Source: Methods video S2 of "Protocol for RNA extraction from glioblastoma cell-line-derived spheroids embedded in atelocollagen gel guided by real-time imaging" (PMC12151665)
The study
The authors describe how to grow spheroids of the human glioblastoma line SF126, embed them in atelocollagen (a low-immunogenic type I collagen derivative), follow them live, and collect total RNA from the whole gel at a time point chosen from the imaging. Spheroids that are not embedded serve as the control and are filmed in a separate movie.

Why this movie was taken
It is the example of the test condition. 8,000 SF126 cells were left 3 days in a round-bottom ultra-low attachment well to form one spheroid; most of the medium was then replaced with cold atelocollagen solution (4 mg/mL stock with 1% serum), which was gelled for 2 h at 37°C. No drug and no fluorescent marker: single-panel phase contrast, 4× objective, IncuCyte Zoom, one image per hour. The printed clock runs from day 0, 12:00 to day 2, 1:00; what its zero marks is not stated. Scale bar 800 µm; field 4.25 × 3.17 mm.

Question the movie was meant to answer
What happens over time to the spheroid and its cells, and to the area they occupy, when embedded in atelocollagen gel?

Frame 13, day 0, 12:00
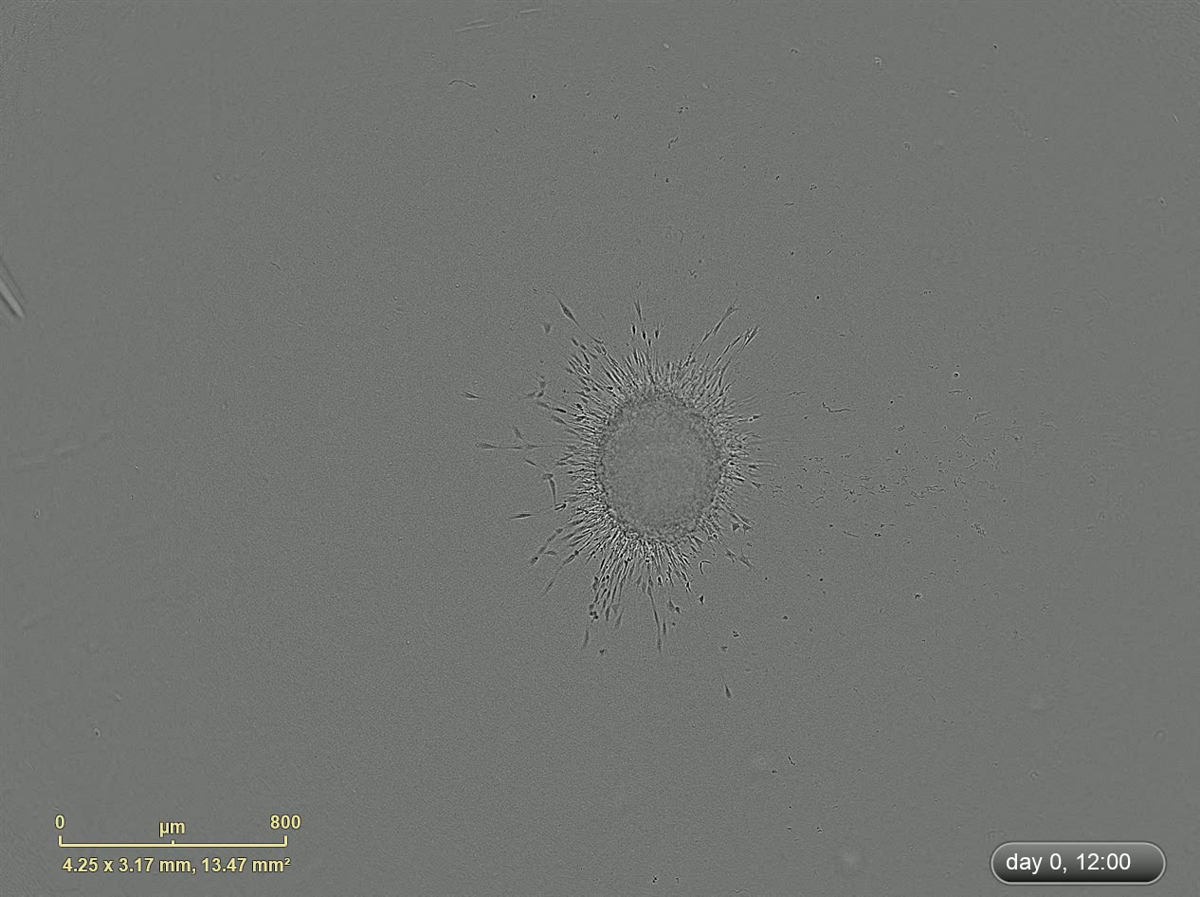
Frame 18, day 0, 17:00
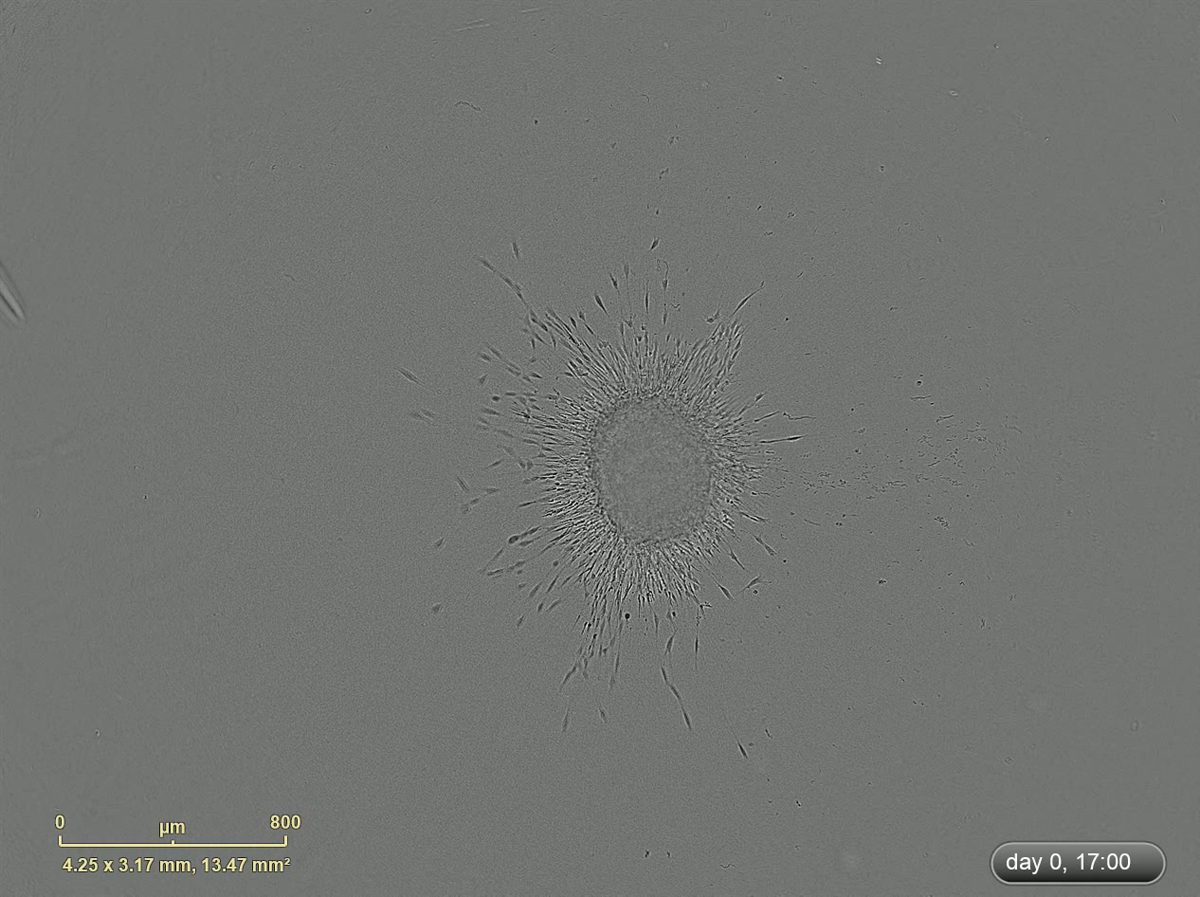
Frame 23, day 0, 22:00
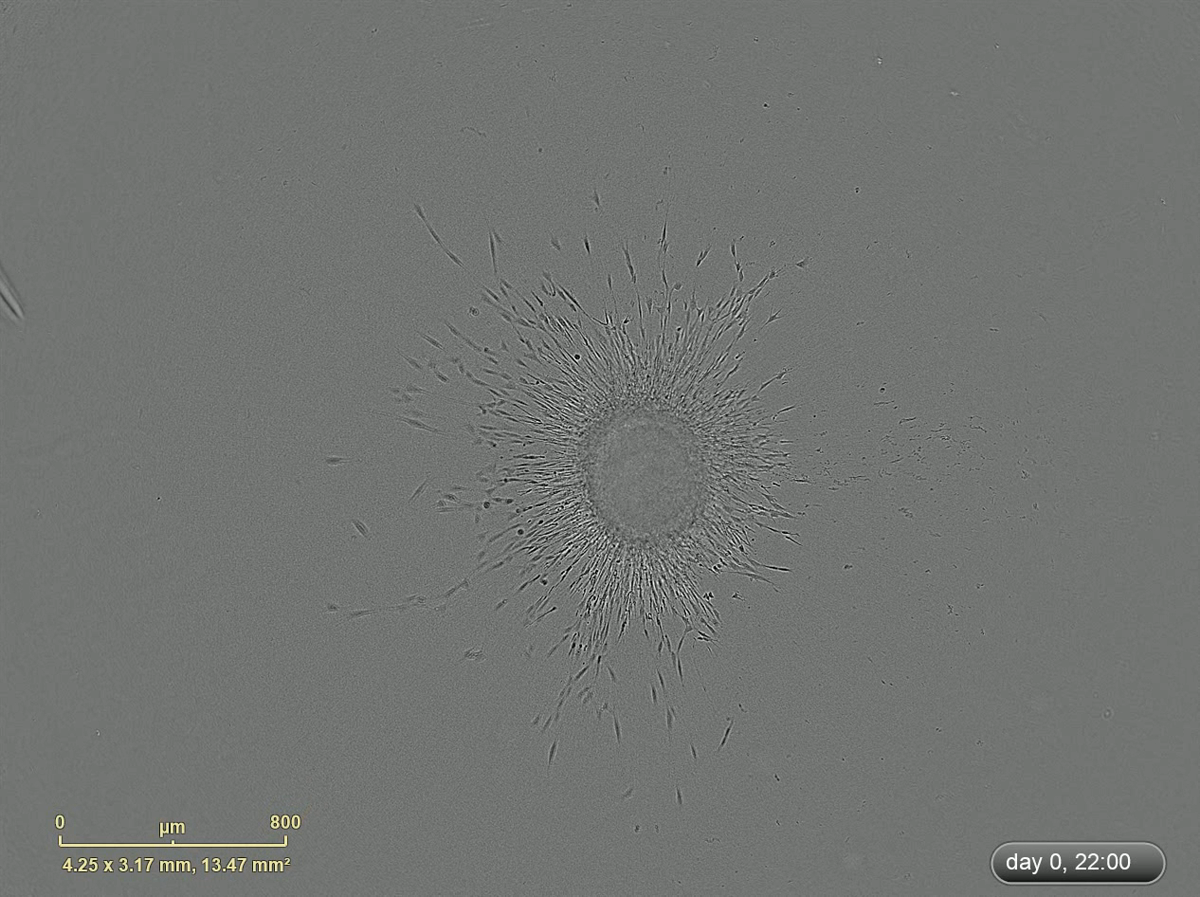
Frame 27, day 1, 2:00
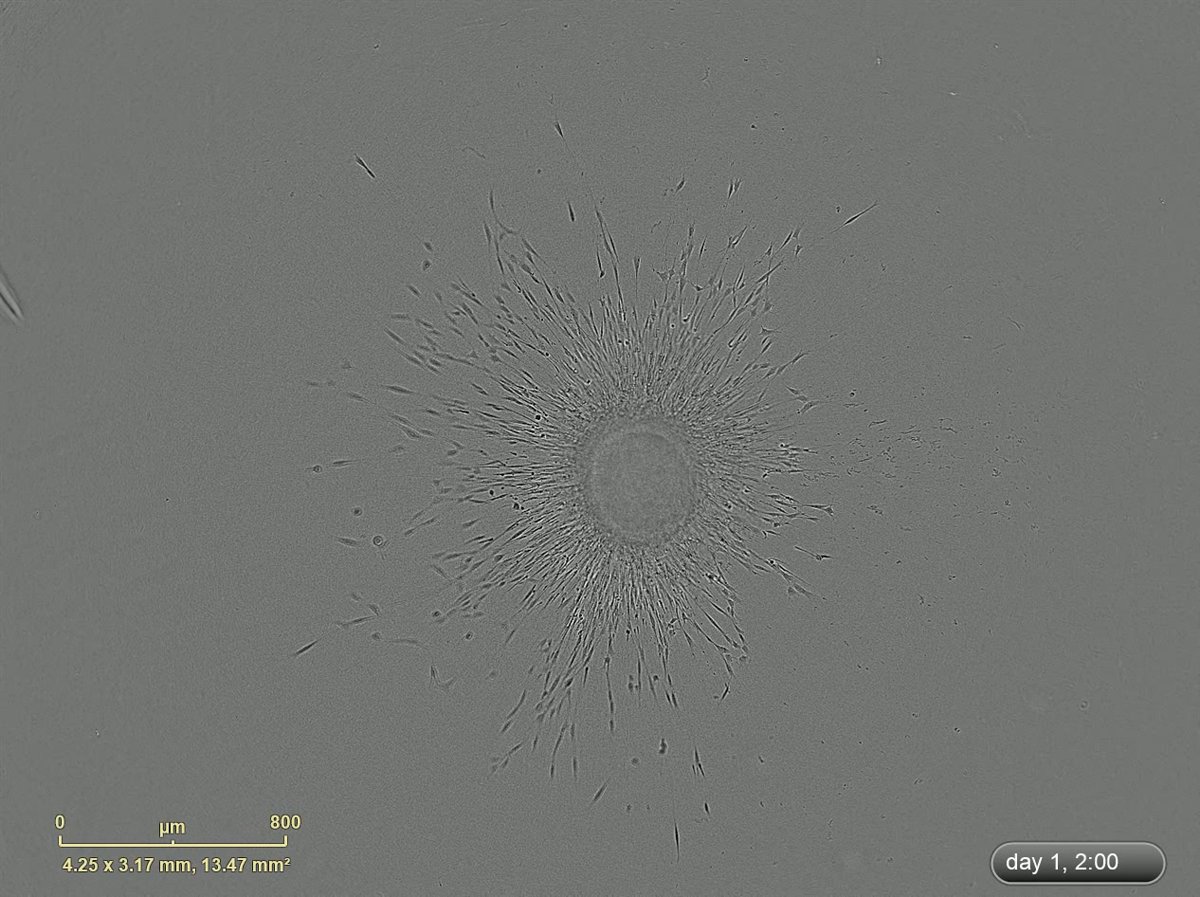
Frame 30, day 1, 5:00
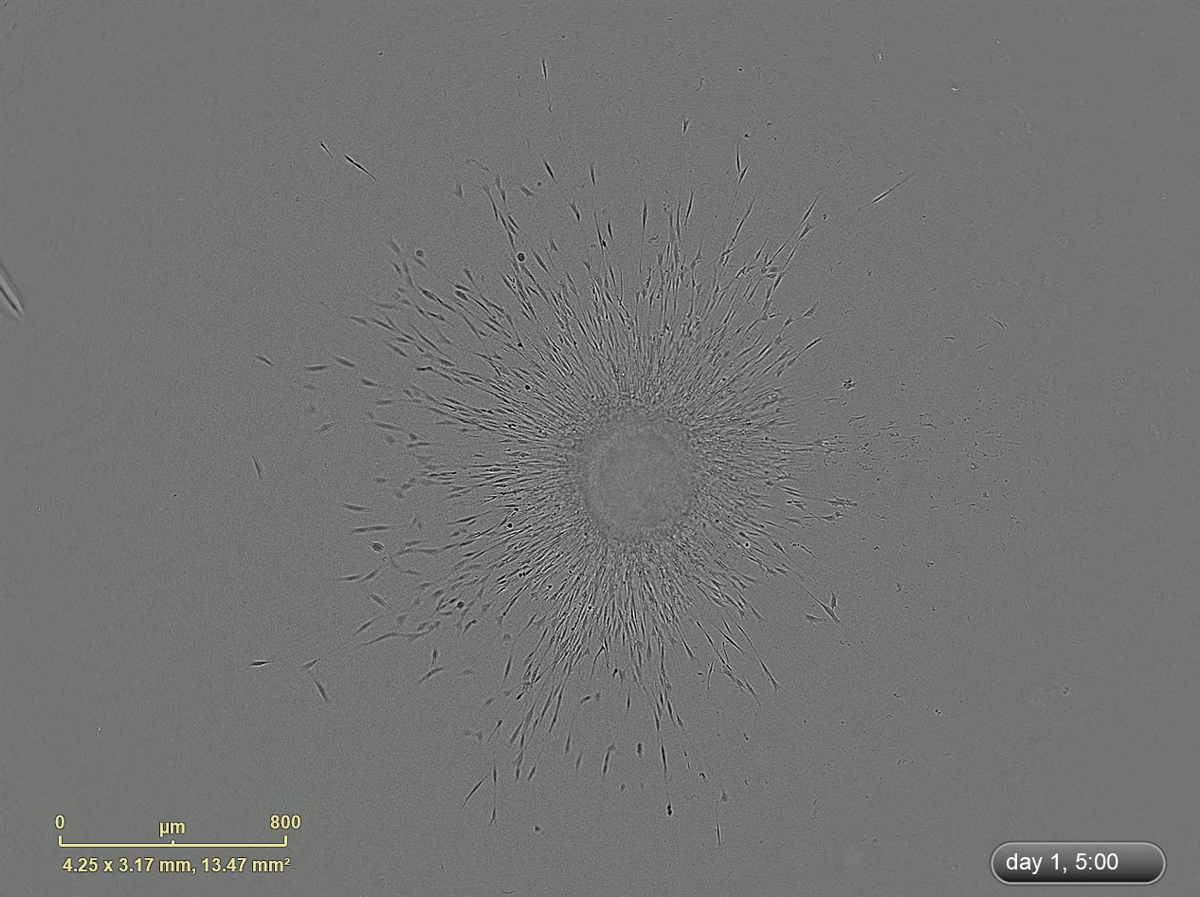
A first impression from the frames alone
Collagen inflow is strongest when the fewest cells have invaded, and slows as the cell cloud grows. Seen and measured in the notes: particles beyond the lagging flank slide toward the core at about 25 µm/h when the corona is short, and at about 16–18 µm/h late, although the invaded area has grown about sevenfold from day 0, 12:00. If each invading cell added traction to a compliant gel, inflow should hold or rise with cell number. Inference: the early pull could come from the spheroid as a unit, from its surface tension or cortical contractility, or the gel could be relaxing or losing its anchorage after gelation. Stiffening of the compacted collagen near the cells, or cells pulling against one another, could also produce the decline. This weakens the simple reading that individual invaders haul the gel in.

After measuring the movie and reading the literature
Collagen inflow rises, holds, then slows
On the side where fewest cells invade, collagen slides toward the tumour spheroid before cells leave it, speeds up as invasion starts, holds for most of a day and then slows by about a third while the cell cloud keeps growing, a time course already published for another tumour line.

The cause is untested: there is no cell-free gel, no drug and only one well. What can be seen is the motion, and it supports only part of the first reader's claim.

The slowdown is real on the flank with fewest invaders. Specks 1.1-1.3 mm to the right of the spheroid slide inward at about 26 µm/h around hours 12-18 and 24-30, then at 21, 20 and 17 µm/h by hours 42-45. The same specks slow across hour 30: 28 of 28 on the right, 13 of 13 lower right, 4 of 4 upper right. Known shifts are recovered within about 1 µm.

The headline fails. The reader saw hour 12 onward; the file begins with a smooth spheroid. The gel is already moving then, but more slowly, 14-20 µm/h on the right. As cells emerge it accelerates: from hours 6-12 to 12-18, 28 of 28 right-hand specks, 8 of 8 lower right and 8 of 9 upper right sped up. Speed then holds, with a dip, through a threefold growth of the cloud. A likely focus change near hour 5-6 could inflate the first jump, but not the later rise.

Other flanks do not keep the same clock. Above the spheroid, 10 of 11 specks already slowed in the interval when the right sped up; the left has too few specks to judge. The right-hand fall at hour 30 is also rather sudden.

Biologically, inflow before outgrowth, steepest near the spheroid, fits a pull by the spheroid and its surface cells. Slowing later need not mean weaker pull, because speed measures new deformation; a stiffening or nearly balanced gel slows under steady force. Gel area crossing the right-hand front stays near its hour-27 level. The spheroid also drifts 4-6 µm/h away from the lagging flank, as expected if the gel is less anchored there. Passive shrinkage or slipping remains open.

The source paper shows no gel motion in its text or any of its eight figures. The result is already in print: in CT26 spheroids, collagen contraction precedes invasion, peaks at 30-33 h and slows while invasion continues, and a one-sided cut drives the spheroid away (PMC4896628). In HT1080 the pull decays ninefold by day 3 and depends on myosin and β1 integrin (PMC4791242). What is left is one more example, in another line and gel.

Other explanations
1. Cell-independent gel shrinkage, relaxation or slipping in the round-bottom low-attachment well (about 20% as main cause). For: the right side moves almost as a plug late; core and gel drift together; gel moves hundreds of µm; no cell-free gel was filmed. Against: early flow is steepest near the spheroid, and 6-18 h acceleration on E/SE/NE is not what decay from gelation predicts. Two of N's features (early slowing, little early rise) do fit passive decay.

2. Changed or lost anchorage on the lagging side (about 30% as contributor to the asymmetry and the hour-30 step). For: fast plug-like gel, core drift away from that flank, fewer invaders there; PMC4896628 produced these by cutting the gel on one side. Against: no gel edge is visible.

3. Invaders pulling against one another or pushing outward (about 10%). For: N slows before E. Against: W/NW, where most cells are, have only 1-4 paired specks and cells mixed in.

4. Sampling artefact from later specks lying farther out (under 3%): rejected by fixed-radius and same-speck tests.

5. Stage or frame jitter (under 2%): jumps are mainly vertical and cancel.

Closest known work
Nearest: PMC4896628 (opened; CT26 colon carcinoma spheroids in collagen, n=19). Same: inflow starts at once before invasion, accelerates, peaks at 30-33 h, slows while invaded area continues to grow; authors say invasion is not required for the pull and invoke stiffening; a one-sided cut moves the spheroid away and reduces invasion on that side. Differs: cell line, gel and well, uneven timing between flanks here. Left as new: only SF126 in atelocollagen, one well.

PMC4791242 (opened; HT1080): beads move about 68 µm in the first 7 h; bead motion falls 9-fold by day 3; blebbistatin, Y-27632 or β1-integrin depletion reduce it. Much of the first reader's proposed test.

PMC7192581 (opened; U87, A172 glioblastoma): inward deformation and inferred contractility rise over 12 h; the late slowdown is not covered in the passages read.

PMC11069407 (opened; GL261 glioblastoma): gel contracts toward the spheroid before migration; surface tension, cell-matrix interaction and poroelastic effects.

PMC13768457 (opened; MDA-MB-231): mean inward matrix speed 2.9 µm/h in one matrix and 47.1 in a softer one, so the speeds here are not exceptional.

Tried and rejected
Distance sampling: rejected. Tracking bias: rejected by synthetic shifts. Stage drift: plate scratch steady in x; a first scratch match used the wrong rows and was discarded. Uneven time steps: the clock is hourly in the 49 frames read; the last frame duplicates its predecessor and was dropped. A same-speck test across hour 5 was tried on E and found no specks. An areal-compaction estimate (0.35%/h at 0-5 h, 1.17 at 18-24 h, 0.77 at 42-49 h) agrees with a rise and fall but depends on a poorly constrained slope. SW is unusable.

